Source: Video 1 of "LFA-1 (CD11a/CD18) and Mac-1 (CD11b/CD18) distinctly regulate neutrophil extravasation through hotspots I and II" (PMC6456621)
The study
The authors use two-photon microscopy in living, anaesthetised mice to film how neutrophils leave blood vessels of the exposed cremaster muscle, and study the integrins LFA-1 and Mac-1 in this process.

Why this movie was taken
It is part of the basic description of neutrophil behaviour at an inflamed vessel. The mouse is LysM-GFP; the green cells are neutrophils. Red marks the blood vessel, most likely Texas Red/dextran injected into the blood (the caption does not name the dye). The vessel was stimulated with the bacterial peptide fMLP. By the general methods, stacks with 1 µm steps to a depth of 25–30 µm were taken every 30 s. The file opens with a flat view (scale bar 20 µm, clock from 00:00:00) and ends with a three-dimensional view (scale bar 10 µm, clock about 30 min) with pale lines, probably cell tracks, and a colour bar labelled Time. Where the view changes, and whether the clock restarts, is not known.

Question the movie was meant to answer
How do neutrophils move in and around the stimulated vessel, and do they cross its wall, and if so where?

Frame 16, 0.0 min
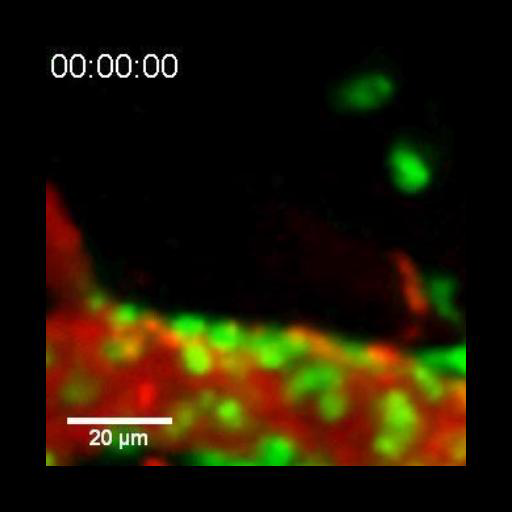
The vessel is already inflamed when filming starts: neutrophils crowd its lumen and line its edge. It is probably a postcapillary venule, the usual site of neutrophil exit, with a side branch joining it. Its wall is endothelium backed by basement membrane and pericytes, unlabelled here, so the edge of the plasma dye stands in for it. fMLP acts on neutrophil formyl peptide receptors. In other work this switches LFA-1 and Mac-1 to high-affinity states that bind endothelial ICAM-1, so that rolling cells arrest, crawl and then squeeze through the wall. The movie asks whether and where these cells cross.

LysM-GFP cells, mostly neutrophils though some monocytes and macrophages also express the reporter, sit in a near-continuous row along the upper wall. Others overlap the dye, so they lie in the lumen or on the wall above or below it. Rounded and elongated bodies are both present, but one frame cannot separate adherent cells from passing ones. Two cells already lie well outside in the muscle tissue, another beside a thin dye-filled strand, perhaps a capillary, and a stretched one hugs the wall near it. The outside cells may have emigrated earlier or been resident; no crossing has been seen yet.

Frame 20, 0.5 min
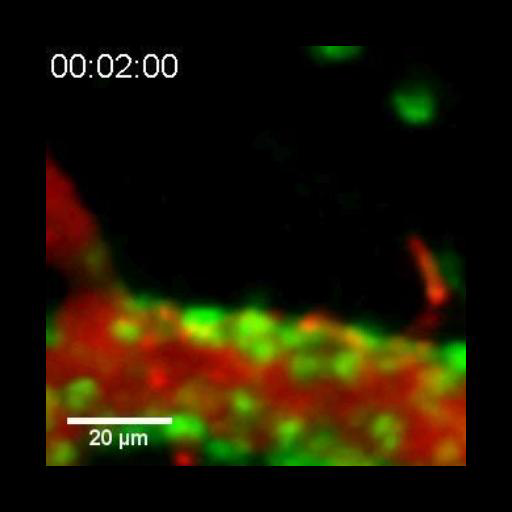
Most neutrophils in the venule are held on its wall, while those already in the muscle are migrating. By the movie's clock two minutes have passed, and the crowded row at the upper wall keeps roughly its place relative to the side branch once the few-micrometre tissue drift is allowed for. Free-flowing cells would have been swept away, so these are adherent, probably by LFA-1 and Mac-1 binding ICAM-1. They are not inert: an arched mass in the lumen resolves into two rounded bodies, either two neighbours separating or one cell changing shape.

The two extravascular cells move away from the venule, about 10 µm beyond the drift, or roughly 5 µm/min, and one is leaving the field. That amoeboid pace suits neutrophils better than sessile resident macrophages. A chemoattractant gradient may guide them, but two tracks cannot show this. Faint LysM-GFP haze outside the upper wall is too slight to count as a crossing.

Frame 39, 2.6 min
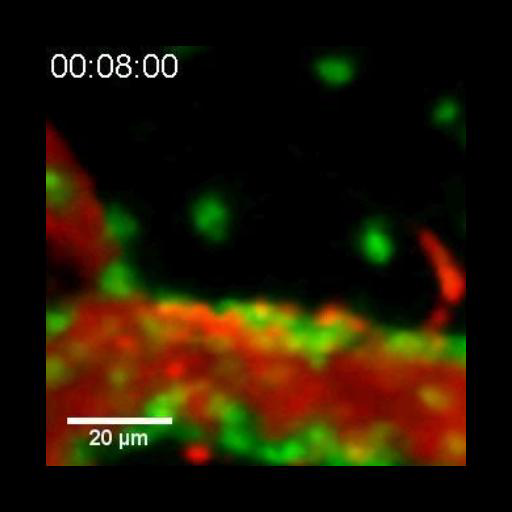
Neutrophils now appear to be leaving the venule through its upper wall, one after another at separate places. The LysM-GFP haze I dismissed at 2:00 was probably the first sign: it became a body outside the dye edge by 3:30 and a detached, elongated cell by 4:00, when the authors mark it "1". That cell then migrates into the muscle at about 3–4 µm/min. A second neutrophil bulges out near the thin dye-filled strand, is clearly outside by 6:30 and follows at a similar pace.

At the side-branch corner, two more cells project beyond the dye by 8:00 but still touch the vessel, so their crossing is unfinished or uncertain. Without labelled endothelium, perivascular cells stepping off the wall remain possible, and the route, between or through endothelial cells, is unresolved.

The luminal row thins near the branch, though crawling or detachment could also cause this. The dye edge shows no obvious plume at the exits, suggesting that gaps stay tight around the cells or reseal quickly.

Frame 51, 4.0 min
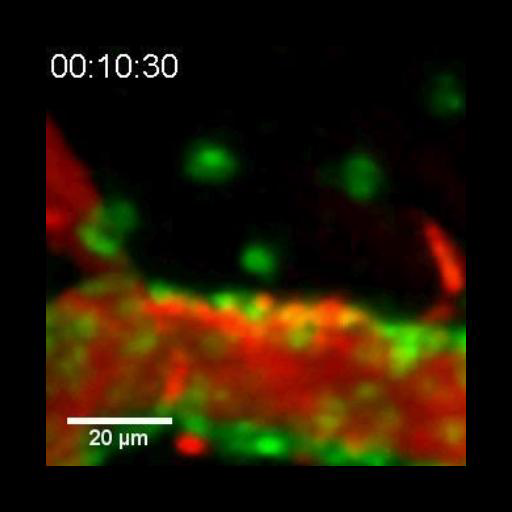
A further neutrophil completes its exit through the upper wall, and it uses almost the same spot as cell "1". Nothing projects there at 8:00. By 9:00 a broad, dim cell sits just outside the dye, and by 9:30 it is rounded and detached, where the authors mark it "2". Once tissue drift is subtracted, it emerges within about 2 µm of where "1" came out six minutes earlier, a first hint that this patch of wall is easier to cross. The visible outward phase takes under about 1.5 min, though earlier passage within the wall cannot be seen. The cell then moves only about 2 µm/min, perhaps repolarizing in the matrix, while the two ahead keep migrating outward at roughly 3.5–4.5 µm/min.

I read the side-branch corner too readily as unfinished crossing: one cell stays put, and the other moves about 6 µm up the branch and overlaps its dye. It may be crawling on either face of the wall; abluminal crawling along pericytes is known elsewhere (PMC9672103).

LysM-GFP signal thins beneath the exit and strengthens near the capillary-like strand, probably through crawling or new arrest. Clear dye leakage is still absent.

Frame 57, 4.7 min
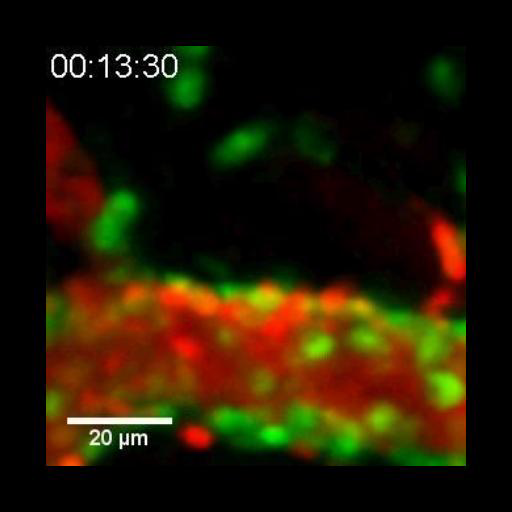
The newly emigrated neutrophil, cell "2", switches from pausing to fast migration, supporting the idea that it was repolarizing after exit. Until about 11:30 it stays rounded and moves only about 3 µm/min; it then accelerates to roughly 9–14 µm/min, first slanting toward the side branch, then outward. By 13:00 it reaches roughly where cell "1" was at 10:30, but then turns away and elongates, so any shared path or attractant was followed only briefly. Actomyosin-driven amoeboid motion is the likely engine. Cell "1" continues at about 5 µm/min; the third migrating cell veers across the tissue and dims, probably leaving the imaged depth.

At the wall beneath exit 2, a neutrophil spreads into a wedge that indents the dye, then rounds up slightly farther along, suggesting crawling rather than crossing. Faint LysM-GFP signal outside the wall nearby may be another exit, still unproven. The side-branch pair changes shape but remains perched at the dye edge. Several rounded cells become distinct in the lumen, one holding its place from 12:00 and therefore probably adherent.

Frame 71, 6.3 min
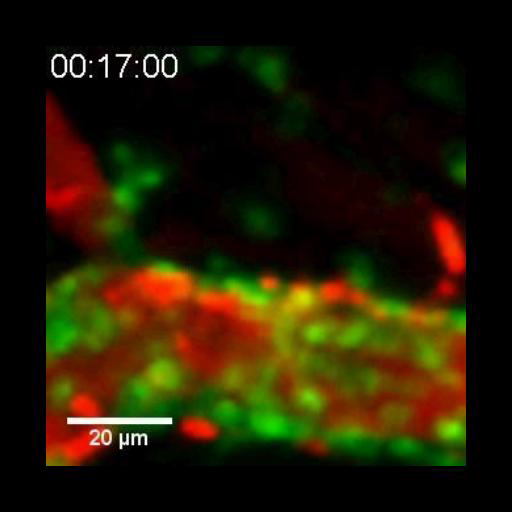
A third marked neutrophil leaves through the patch of upper wall already used by "1" and "2". Only haze lies there at 13:30, a small body forms by 14:30, and by 15:00 it is detached and marked "3". With drift subtracted, it emerges within about 2–3 µm of the earlier two, which is less than a cell width, so reuse of one opening is now more likely than three chance crossings. Unlike cell "2", it does not linger: it moves outward at about 4–5 µm/min while still rounded, so pausing after exit is not obligatory. Neutrophils remain beneath the exit, probably queued at this permissive stretch of wall. Another body emerges nearer the capillary-like strand by 17:00, probably a further crossing at a second site. Of the haze I flagged earlier, the patch nearer the side branch stays put, so it may be a stalled or perivascular cell.

In the muscle, cell "2" meets the dim third migrant, overlaps it at 15:00, then one moves off about 10 µm in a minute before slowing. The side-branch pair sends branched protrusions into tissue. More LysM-GFP cells appear in the lumen, suggesting continued recruitment, though a small focal shift could contribute.

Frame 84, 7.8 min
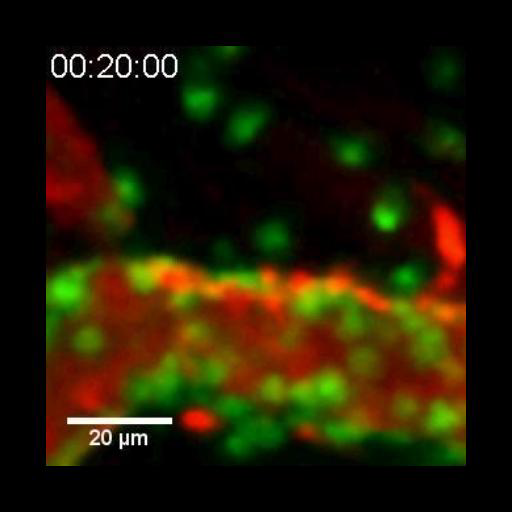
A fourth marked neutrophil leaves through the same patch of upper wall, about 4–5 min after "3". The tissue there is empty at 18:00, a dim bulge forms by 19:00, and cell "4" is detached by 20:00, so its visible outward phase again lasts only a minute or two. With drift subtracted it emerges within about 2 µm of the earlier exits. The body near the capillary-like strand has also come free, confirming its exit. It stretches, then rounds up, averaging about 3 µm/min. Another cell appears beside it at the wall by 20:00, some 8 µm farther along, probably a further crossing in a second favoured stretch.

At the side branch, a protrusion becomes a migrating cell by 18:00, leaving its partner on the wall. It meets what is probably cell "3" at 19:00, and the two then separate. One distant neutrophil travels toward the strand and back toward the venule at about 4–5 µm/min, which argues against a simple outward gradient.

Neutrophils now bulge beyond the lower wall too, suggesting exit there, though none has detached. Dye still shows no leakage plume.

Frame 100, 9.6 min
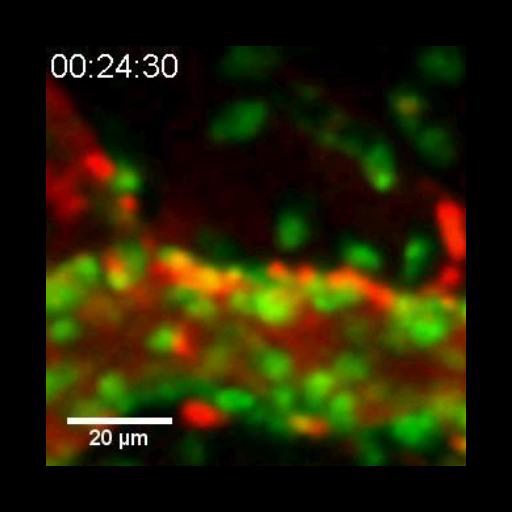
Neutrophils now leave the upper wall in a burst, one of them again through the patch used by "1" to "4". A dim body caps that patch at 22:30 and is detached by 24:00, where it is marked "5"; with drift subtracted it starts within about 2–3 µm of the earlier exits. Closer to the capillary-like strand, LysM-GFP signal flattened along the outer wall at 22:30 gives way to two bodies by 24:00; by 24:30 both lie beyond the dye, one stretched toward the tissue, so that stretch is reused too. Locally permissive junctions or pericyte gaps could favour such repeats, but neither is labelled. In TNF-stimulated cremaster, similar hotspots pass several neutrophils in a row and often lie beside mast cells (PMC9672103).

Cell "4" heads outward at about 5 µm/min on average, with bursts near 9–10 µm/min around 22:30–23:30. The neighbour at the strand first tracks beside it, then turns away and elongates, so the capillary may guide it only briefly.

The lumen stays crowded, so the pool is not running down. Dim bodies below the lower wall cannot be traced to an exit. One tissue cell overlaps dye signal, possibly uptake of leaked dextran, but no plume forms at the exits.

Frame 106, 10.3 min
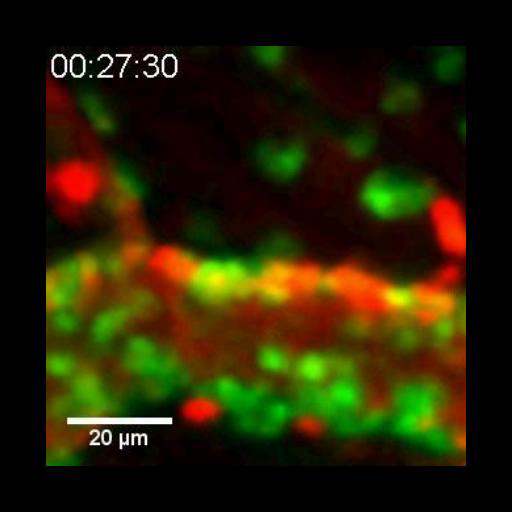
Two neutrophils leave the wall beside the capillary-like strand, confirming their exit, though one hesitates. It stretches outward at 25:00, rounds back against the wall by 25:30, then moves off at about 5–6 µm/min, perhaps because its rear was still gripped by the wall. The pair converges and overlaps by 27:30. They may be touching, or one may be passing over the other; one meeting cannot show signalling between them. Cell "5" keeps migrating outward at about 5 µm/min, while "4" speeds up to roughly 8 µm/min by 25:30.

Beside the side branch, the perched signal resolves into two bodies. One travels about 10 µm along the branch edge while the other stays, so the vessel's outer surface may serve as a track.

The wall pool redistributes rather than shrinks: neutrophils build up along the upper wall on the side-branch side of the shared exit patch and thin a little on its strand side, where dye shows through. Crawling or fresh arrest could explain this. New haze outside the exit patch at 27:00–27:30 may be another crossing, still unproven.

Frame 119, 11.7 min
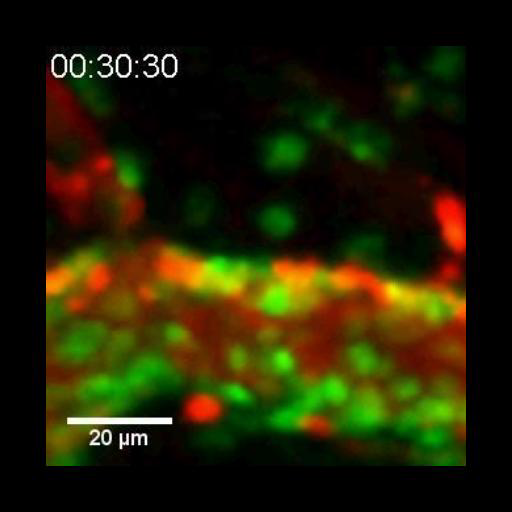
Another neutrophil finishes crossing the same patch of upper wall, confirming that the haze I left unproven was an exit. It stretches outward, detached, at 28:30, where the authors mark it "6", then rounds up and advances only about 1–2 µm/min. With drift subtracted it starts within about 2 µm of cells "1" to "5", so all six marked neutrophils have used one small part of the wall. Its slowing resembles cell "2" and probably means it is repolarizing. Cell "5" ahead of it also almost stops, so migration in the muscle is intermittent.

The overlapping pair near the capillary-like strand separates. One cell heads outward at roughly 10 µm/min, while the other lingers beside the strand until about 29:30 before shifting outward; a third cell nearby blurs identities. They may respond to the same attractant at different times; neutrophil-to-neutrophil relay is possible but untested here. Behind them, a new body outside the dye shifts obliquely outward from 29:00 to 30:30, probably another crossing in this second favoured stretch.

In the lumen, one large rounded neutrophil stands out only at 28:30, perhaps passing or loosely attached. Another lies beneath the exit by 30:30, consistent with the wall pool being replenished.

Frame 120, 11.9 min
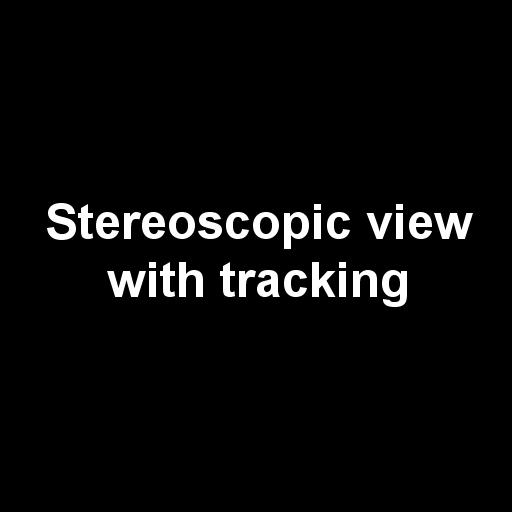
The neutrophils show nothing new here: a title card announcing a stereoscopic view with tracking replaces the tissue, so this gap is an edit and not a pause in migration. The flat sequence ends with six author-marked neutrophils having left, one after another, through a patch of upper wall no wider than a cell, and several unmarked ones through a broader stretch near the capillary-like strand. Exit through the lower wall remains unproven.

The added depth matters because a neutrophil can crawl around a venule's circumference or migrate above or below it, which a flat view could mistake for stalling, dimming or meeting another cell. It could also make exits at different depths look like one site. My speeds are therefore probably minimum values. Tracks that begin inside the dye and continue into muscle would strengthen the case for crossing, although the unlabelled endothelium still hides the route. If the clock restarts, these may be the same cells replayed and should not be counted as new emigrants.

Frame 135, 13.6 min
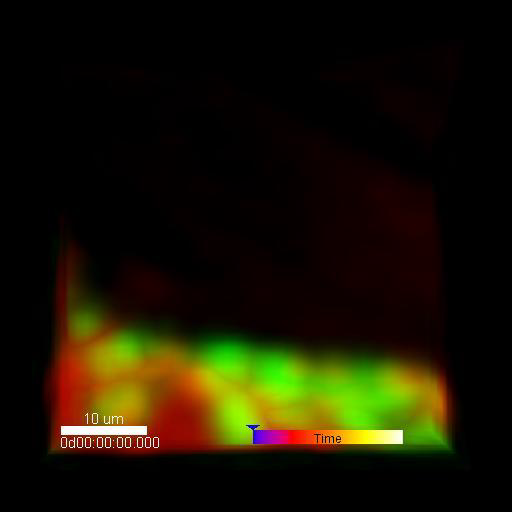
The clock has returned to zero, so this is probably the same inflamed venule replayed, cropped to its upper wall. These neutrophils should not be counted as a new wave. Before the exits, they pack along the wall in an almost continuous row, several cells deep in places, while the muscle just outside holds no clear LysM-GFP cell. That makes a useful baseline: a neutrophil appearing there later must have come from the vessel or entered from the edge of this small volume.

Most bodies mix with the plasma dye, placing them in or against the lumen, although overlap along the line of sight could also produce this. Two in the row show purer LysM-GFP at the outer margin, so they may be pressed against the endothelium or already partly within the wall. One more sits where dye rises along the edge, probably at the side-branch corner. No tracks are drawn yet, and no crossing is visible.

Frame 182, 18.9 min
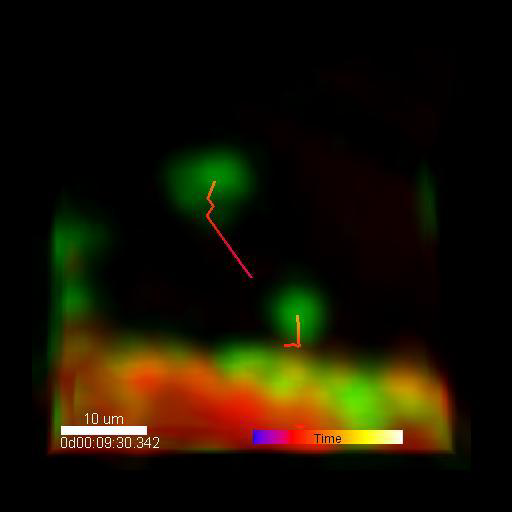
Two neutrophils cross the upper wall through nearly the same spot, the clearest view yet of a favoured exit site. The replay recovers cells "1" and "2": both tracks turn outward from the dye edge within about 1–2 µm of each other in this projection, though depth could still separate them. This agrees with the flat view once its drift is allowed for. A locally loosened junction or pericyte gap is a plausible cause; elsewhere neutrophils cross venules through pericyte gaps and thin regions of basement membrane (PMC3448630).

Cell "1" bulges out from 2:30, is clearly outside by 3:30 and averages about 4 µm/min from 5:00 to 8:30. Its long straight track segment is a real burst, close to 9 µm/min at 7:00–7:30, with the body advancing too. It then zigzags and broadens by 9:30, perhaps choosing between fronts. Cell "2" shifts slightly along the wall before stepping out at about 7 µm/min. The bright neutrophil beneath this site at 8:30 fades as "2" emerges, so it may be the same cell. Both tracks start at the dye edge, leaving the luminal step unseen. No dye plume follows.

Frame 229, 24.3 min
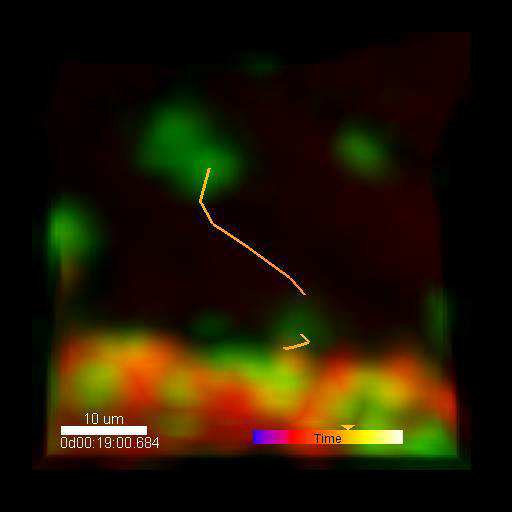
The same small patch of venule wall now passes four neutrophils in succession, which makes a reusable exit site much more likely than chance. Cells "2", "3" and "4" start their tracks within about 1 µm of each other in projection, and cell "1" about 2 µm away. They emerge roughly 4–6 min apart, while neutrophils remain packed beneath.

Cell "3" wavers at the dye edge, within about 2 µm, from about 12:30 until it appears outside at 14:30. Cell "4" slides about 3 µm along the edge by 18:30, then turns outward. Both may be searching for a gap in basement membrane or pericytes, as seen elsewhere (PMC3448630).

In the muscle, cells "1" to "3" take nearly the same corridor, passing within about 2 µm of one point some 18 µm outside the exit. Cell "3" covers it at about 3–5 µm/min to 17:00 and about 7–8 µm/min after that. Beyond this point "1" continues outward while "2", and later "3", bend toward the strand. Matrix structure or attractant left by earlier cells could guide them. Cell "3" meets another neutrophil on the way. Dye signal in the tissue rises faintly but evenly, without a plume at the exit.

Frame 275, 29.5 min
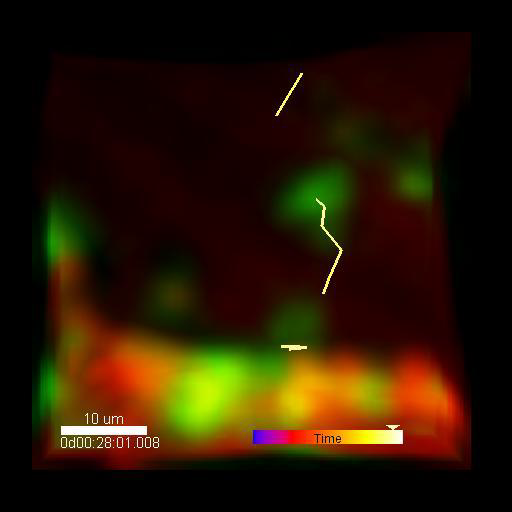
The same patch of venule wall has now passed all six marked neutrophils. Tracks "5" and "6" begin within about 2 µm of the site used by "4", roughly 4–5 min apart, so this is a true exit hotspot in projection: all six starts fall within about 3 µm, less than a cell width. The first cells may have left endothelium, basement membrane or pericytes more permissive, or the patch may have been weak from the start.

Cell "6" shuttles about 3 µm along the dye edge before its dim body rounds up outside by 28:00, as if probing for the opening. Cell "4" follows closely the corridor of "1" to "3" and makes the same bend as "2" and "3", averaging about 5 µm/min, but "5" goes more directly outward at about 4 µm/min, then broadens and pauses by 28:00. The corridor is therefore favoured but optional. Cells "3" and "4" probably leave the volume.

A dim body that has sat outside another stretch of wall since about 12:30 moves slightly outward, so other exits remain possible. Luminal neutrophils gather into a bright cluster about 10 µm from the hotspot, where LysM-GFP signal roughly doubles from 20:00 to 28:00, while the far side thins slightly. Tissue dye brightens until about 26:00 and then fades, without a plume at the site.

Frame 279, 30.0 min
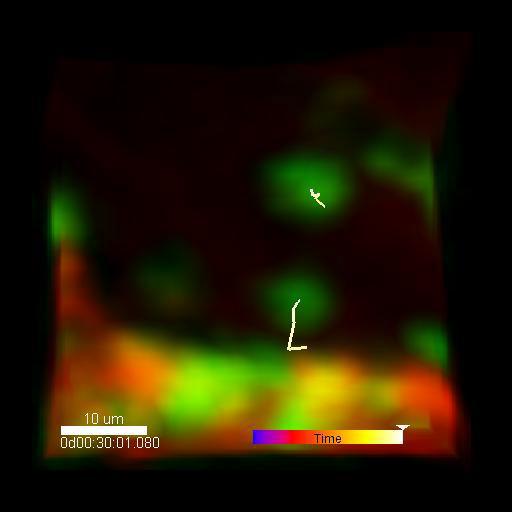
The sixth neutrophil completes its exit and then slows, while another lines up in the lumen behind it. Cell "6" moves out at about 5–6 µm/min from 28:00 to 28:30, then decelerates to under 1 µm/min by 30:00, about 5–6 µm from its exit point and rounded. This matches its slowing in the flat view. Cell "5" also holds its place, broadening while its track jitters within about 1–2 µm. Both may be repolarizing or sampling weak, conflicting cues in the matrix.

The bright luminal cluster I described resolves at 29:00 into at least two neutrophils, one elongated along the wall with its front close to the hotspot. They blur together again by 30:00, and neither crosses. Crawling from neighbouring wall could thus feed the site. A separate cell outside the dye at the volume's edge matches, in time and place, the unmarked one the flat view shows leaving near the capillary-like strand, so it probably exited there.

The movie ends with repeated crossing at one patch and no visible leakage plume, and the faint tissue dye has subsided rather than accumulated. The route between or through endothelial cells, and the roles of LFA-1 and Mac-1, remain untested here.

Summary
Neutrophils in this fMLP-stimulated venule arrest on the wall, cross it one at a time and migrate through the muscle. In other work, LFA-1 and Mac-1 binding to ICAM-1 supports the arrest and crawling; neither was tested here.

At 0:00 LysM-GFP cells already crowd the lumen and upper wall, and a few lie in the tissue. In the flat view the six marked cells appear detached at about 4:00, 9:30, 15:00, 20:00, 24:00 and 28:30, all from the same patch of wall once tissue drift is subtracted. Several unmarked cells leave along a broader stretch near a capillary-like strand. The visible outward phase can take only one to two minutes. Emigrated cells typically move at 3–7 µm/min, but pause, turn and occasionally sprint: cell "2" lingers until 11:30, then reaches about 13–14 µm/min.

The three-dimensional section restarts the clock and replays what are almost certainly the same cells. It again places all six marked exits at one patch. At 30:00 "5" and "6" rest in the muscle while neutrophils still pack the wall behind them.

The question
The movie answers this partly. Neutrophils clearly reach the muscle from the venule, because bodies repeatedly appear at the dye edge and detach outward (flat view 2:30–4:00, 8:00–9:30, 13:30–15:00, 18:00–20:00, 22:30–24:00, 27:00–28:30). It also shows where: exits "1" to "6" lie within about 3–4 µm along the upper wall in the drift-corrected flat view and about 3 µm in the replay (2:30–28:00). Other exits occur near the capillary-like strand; lower-wall exit is unproven. Tracks begin at the dye edge, so no cell is followed continuously from lumen to tissue. Without labelled endothelium, basement membrane or pericytes, the movie cannot show whether cells pass between or through endothelial cells.

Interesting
1. All six marked cells start outward within less than a cell width, 4–6 minutes apart, and "3", "4" and "6" first waver or shift up to 3 µm along the dye edge. The patch may be a weak point in junctions, basement membrane or pericyte cover, or be opened by the first cell. In other work, neutrophils exit through pericyte gaps and thin basement membrane (PMC3448630), and hotspots often lie beside mast cells (PMC9672103). I am fairly sure of the clustering, not its cause. Label VE-cadherin, laminin, pericytes and mast cells, and test whether the patch predates cell "1".

2. Cells "1" to "4" then pass within about 2 µm of one point some 18 µm into the muscle, and "2" to "4" make the same bend there, whereas "5" takes another way. A matrix channel or attractant left by earlier cells could guide them. I am fairly sure of the shared path in projection. Image collagen and muscle fibres, and test a relay blocker such as an LTB4-receptor antagonist.

3. Some emigrants ("2", "6") round up and move slowly after exit, at about 1–3 µm/min, whereas "3" leaves at about 5. They may be repolarizing or detaching their rear. The contrast is modest and the reason unknown. Image F-actin and uropod markers, with and without Mac-1 or LFA-1 blockade.

4. No dye plume accompanies the exits. Tissue dye rises evenly to about 26:00 and then fades, so it is not a simple build-up of leaked plasma; focus or brightness changes could contribute. Gaps may stay sealed around each cell, as contractile endothelial F-actin does elsewhere (PMC4737874). Confidence is low, since small leaks could be missed. Inject tracers of several sizes and measure dye at each exit.

